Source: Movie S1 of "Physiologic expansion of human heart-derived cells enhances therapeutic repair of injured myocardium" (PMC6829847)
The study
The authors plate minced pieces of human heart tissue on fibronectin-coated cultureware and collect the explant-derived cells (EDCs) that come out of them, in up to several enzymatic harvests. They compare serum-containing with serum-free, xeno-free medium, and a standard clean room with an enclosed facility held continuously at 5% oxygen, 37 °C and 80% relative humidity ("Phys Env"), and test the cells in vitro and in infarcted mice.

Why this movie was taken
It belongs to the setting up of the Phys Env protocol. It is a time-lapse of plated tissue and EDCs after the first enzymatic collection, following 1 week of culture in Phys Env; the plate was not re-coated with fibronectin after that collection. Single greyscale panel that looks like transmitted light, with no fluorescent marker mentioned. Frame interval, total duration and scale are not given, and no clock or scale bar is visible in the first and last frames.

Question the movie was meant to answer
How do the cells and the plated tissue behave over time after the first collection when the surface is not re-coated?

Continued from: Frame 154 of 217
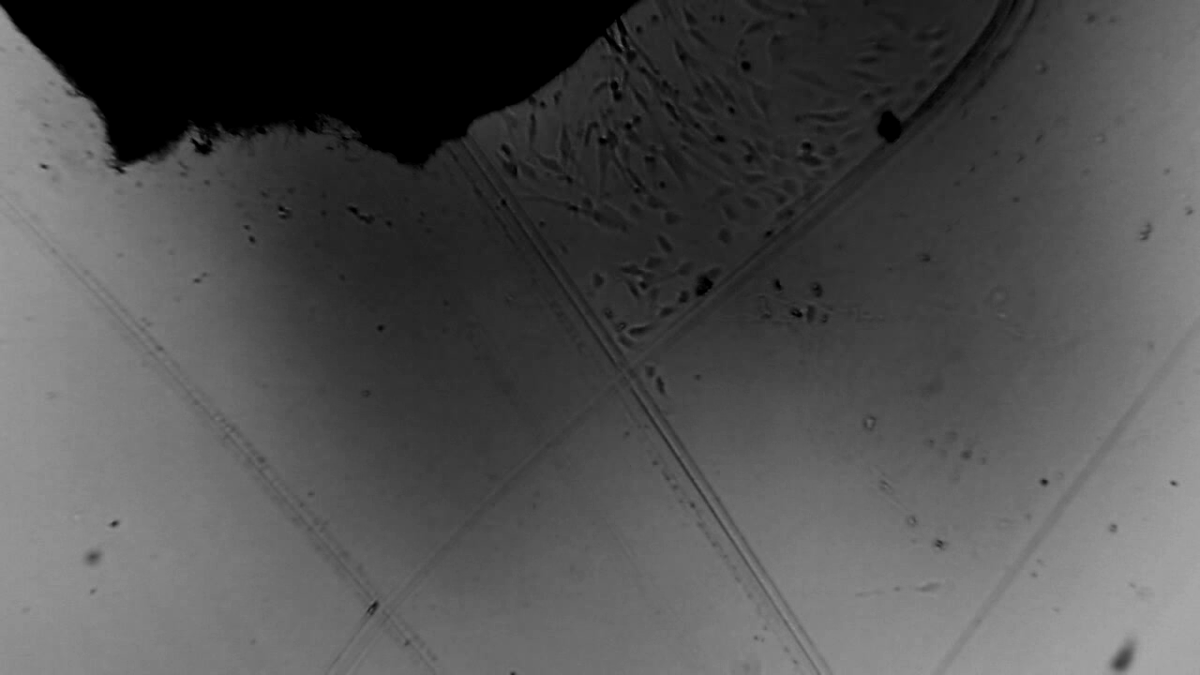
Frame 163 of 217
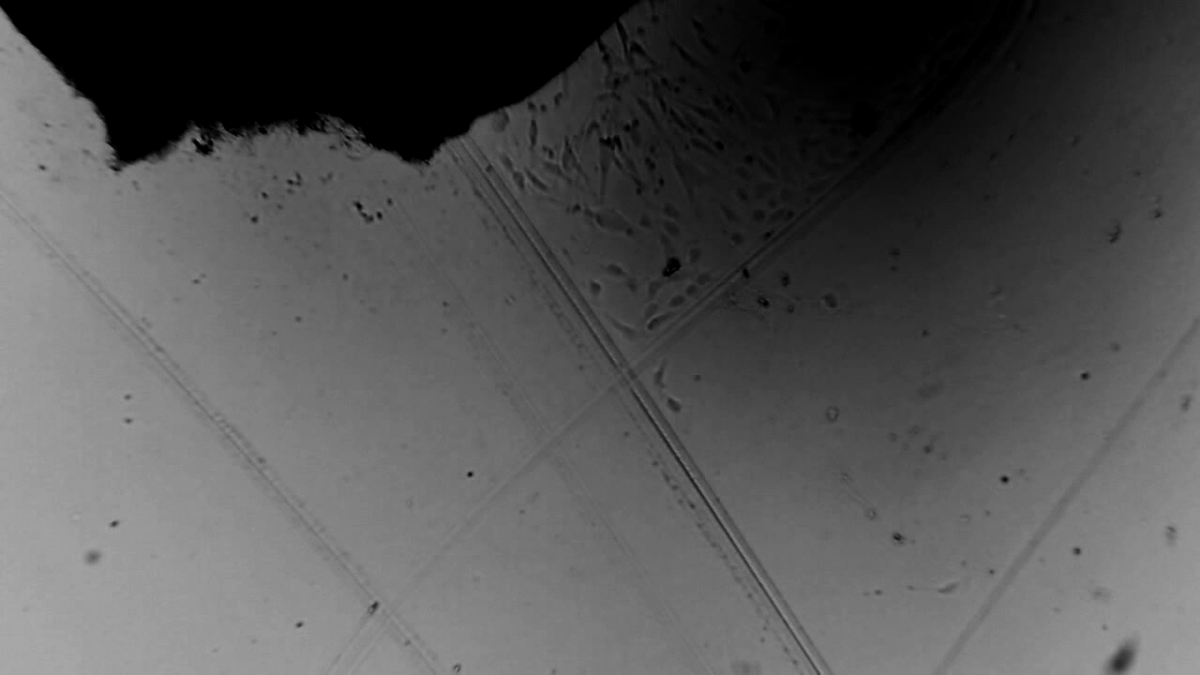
The explant-derived cells consolidate their breach of the outer groove. The two small bodies beyond the crossing move apart and further from the tissue, against the drift of loose material, so they are probably crawling cells that have gripped fresh plastic. Just inside, an elongated cell advances along the groove behind a row of oval cells, so most of the population is still guided or held there. The branched group near the crossing disperses into more separate cells.

A spindle-shaped cell deeper in the corner briefly becomes a tight, dark doublet and then gives way to spread cells, again suggesting division. The neighbouring large clump merely drifts past. The daughter on open plastic advances outward with its long process trailing, so it remains polarised.

Two round bodies across the inner groove travel quickly and disappear, as expected for unattached cells or debris. The fragment stays anchored, and its bare edge shows only rearranging particles. Deep shading now hides much of the far outgrowth, so cell loss there cannot be inferred.

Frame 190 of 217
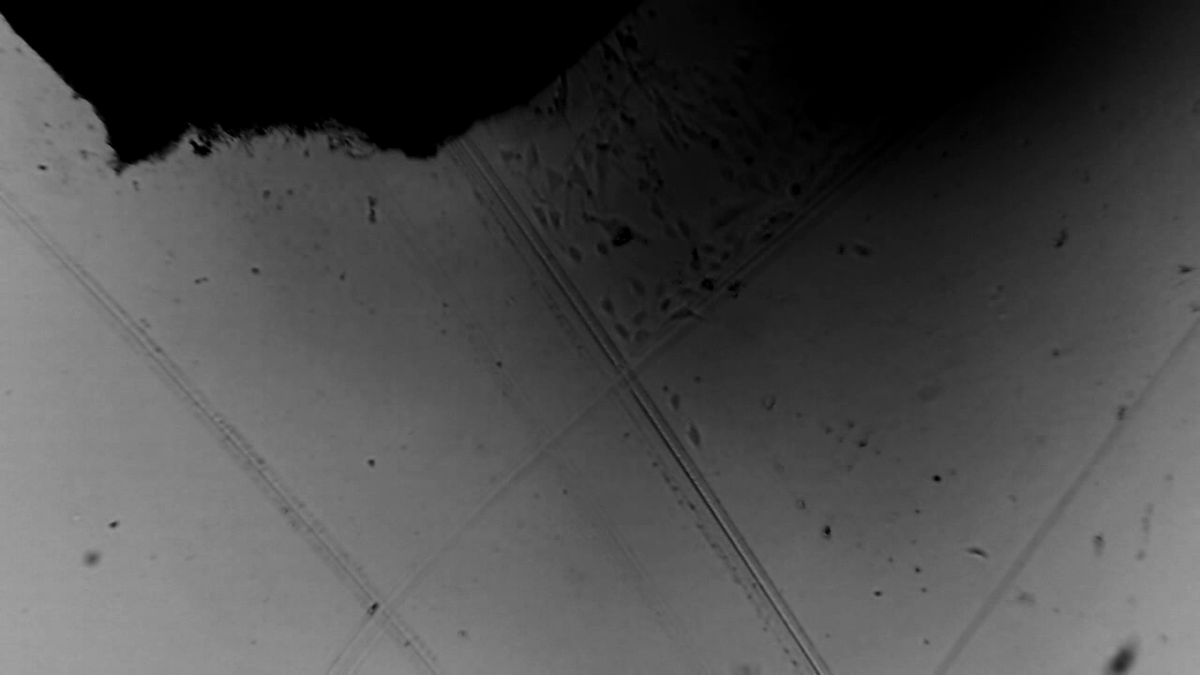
The explant-derived cells keep advancing, filling the corner and moving onto fresh plastic. Small oval and branched cells now pack right into the apex where the grooves cross, but most still stop there. The pair beyond the crossing moves further from the tissue along the inner groove's continuation, elongated and roughly parallel to it, which supports crawling with contact guidance. Drifting dark bodies have reached the outer groove, so not every dark body there is a cell rounding for mitosis; one cell just inside it rounds up late and gives way to smaller bodies, which suggests a division without resolving it.

The leading cell's two likely daughters now behave differently. The one farther out loses its long trailing process early, turns, and ends as a shorter spindle displaced sideways. It probably released its rear adhesions and repolarised; without a groove or neighbours to steer it, its direction appears less persistent. Its sister, nearer the outer groove, crawls on over open plastic as a compact spindle, past the last of the drifting bodies.

The fragment's lower tip recedes slightly and looks blunter while its flank holds, consistent with local deformation of anchored tissue. Its bare edge still yields no recognisable cells.

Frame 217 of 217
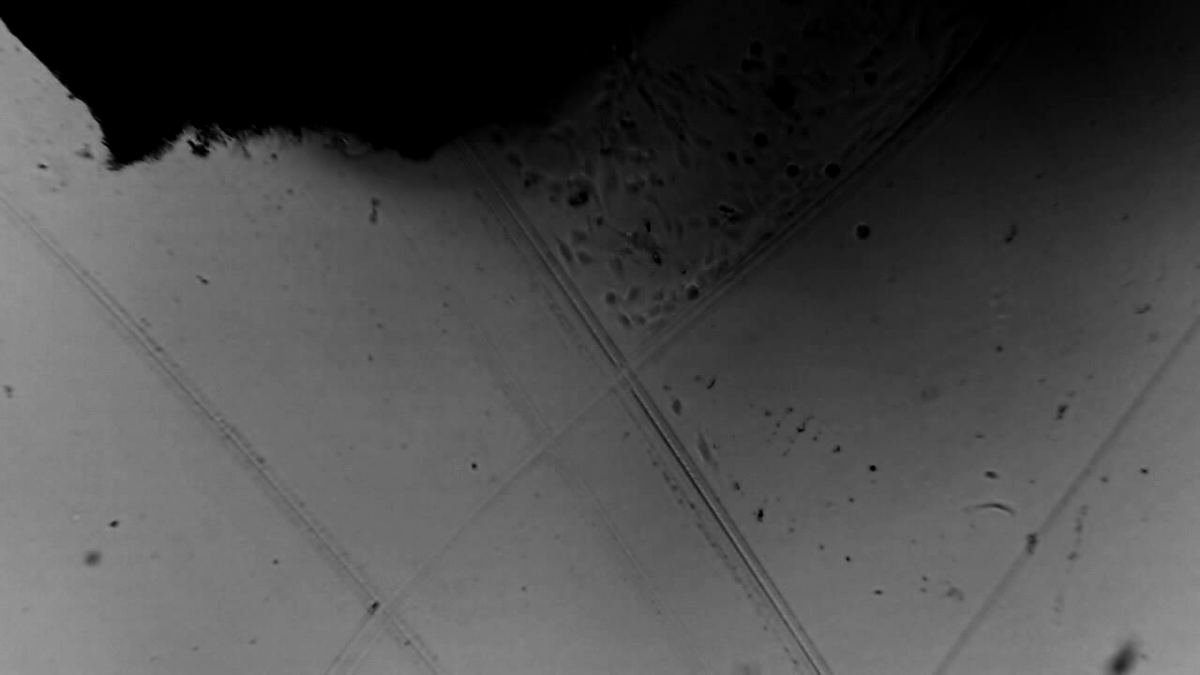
The explant-derived cells keep dividing to the end, so the un-recoated surface still supports a cycling population. Near the apex, a rounded cell tightens, appears briefly as a doublet and leaves another body beside it in the row along the outer groove. Deeper in the corner, a large, broadly spread cell draws itself into an unusually large sphere, holds still for several images and then gives way to an irregular close pair; a smaller sphere beside it becomes a clear doublet. Unlike the nearby clump and its strand, which drift toward the tissue, these bodies stay in place, favouring mitosis over debris. A few spheres beside the outer groove stay round to the last frame, so division is not proven for every one.

The leading cell's two likely daughters end differently. The one farther out remains attached and elongated, stretching and then shortening its process. Its sister, nearer the outer groove, creeps on as a spindle and then rounds up at the very end. It may be entering another mitosis, but the movie stops before that can be told from detachment. Beyond the crossing, the outer cell of the pair inches further along the groove while the inner one barely moves.

The fragment remains anchored, its bare edge still without outgrowth; shifted shading hides part of its flank. Residual coat and cell-made matrix probably suffice here, though without a re-coated comparison their adequacy cannot be ranked.

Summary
Heart tissue fragments supply explant-derived cells, which grip matrix through integrins, crawl by actomyosin traction, and round up and re-grip when they divide. No clock is given, so times are frame numbers; each image is held for about three frames, so there are only some 73 time points. At frame 1 a few dozen spindle-shaped or branched cells lie along one flank of the fragment. By frame 40 they spread outward, the leading cell following a groove past a crossing. Repeated sequences of rounding, doublet and spread cells suggest division from the first frames to the last. The leading cell probably divides at about frame 70, and its daughters are apart by frame 73. The cell-covered part of the sector between two grooves roughly doubles, mostly between frames 40 and 142. By frame 154 two cells have crossed in single file beyond the crossing; most others stay inside. The fragment never detaches, but its flank and lower tip withdraw from the outgrowth, mostly before frame 115 on the flank, while its far side shifts the other way. Its other edge shows no recognisable outgrowth. Loose bodies drift throughout.

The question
Without re-coating, the explant-derived cells stay motile, apparently divide and populate the flank more densely (compare frames 1, 88 and 154), while the tissue stays attached but draws back and changes shape. The movie answers this partly. Continued attachment and expansion on one flank are clear. Outgrowth is uneven: the bare edge stays empty, few cells reach distant plastic, and frame 217 shows many rounded bodies. Cells losing adhesion round up in a way that superficially resembles mitotic rounding (PMC10165398), so only those seen to split and re-spread count as likely divisions. Fresh emigration cannot be separated from division of cells left after harvest, or from cells uncovered as the tissue withdraws. With one fragment and no re-coated control, the movie cannot show whether fibronectin is dispensable or limiting.

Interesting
First, the outgrowth stays largely within the sector bounded by two grooves, though isolated cells travel along or beyond them. Grooves may guide and partly block cells through topography or broken coating. I am fairly confident of the pattern, not the cause. Grooves made before or after coating, with fibronectin staining, would test it.

Second, the leading cell's probable division gives daughters with divergent paths. One crawls onto open plastic, turns (frames 163–190) and is still elongated at the end; the other returns to the crossing, follows the outer groove, leaves it and rounds up by frame 217. Division may reset polarity, and the sisters' later timing may differ. My confidence is low to moderate, from one lineage. Nuclear and Golgi reporters with tracking of many divisions would test it.

Third, only one flank yields cells, and that flank moves away from them. In the companion movie, titled as cells placing traction on plated tissue, a fragment ringed by dense outgrowth moves toward it; here the motion is opposite, so pulling by these flank cells is unlikely to dominate. Tissue contraction, weakened marginal adhesion or a pull from an unseen side could contribute. The movement is clear, its cause a guess. Sectioning and staining both edges, re-coating only the bare side, and inhibiting myosin would help separate these explanations.

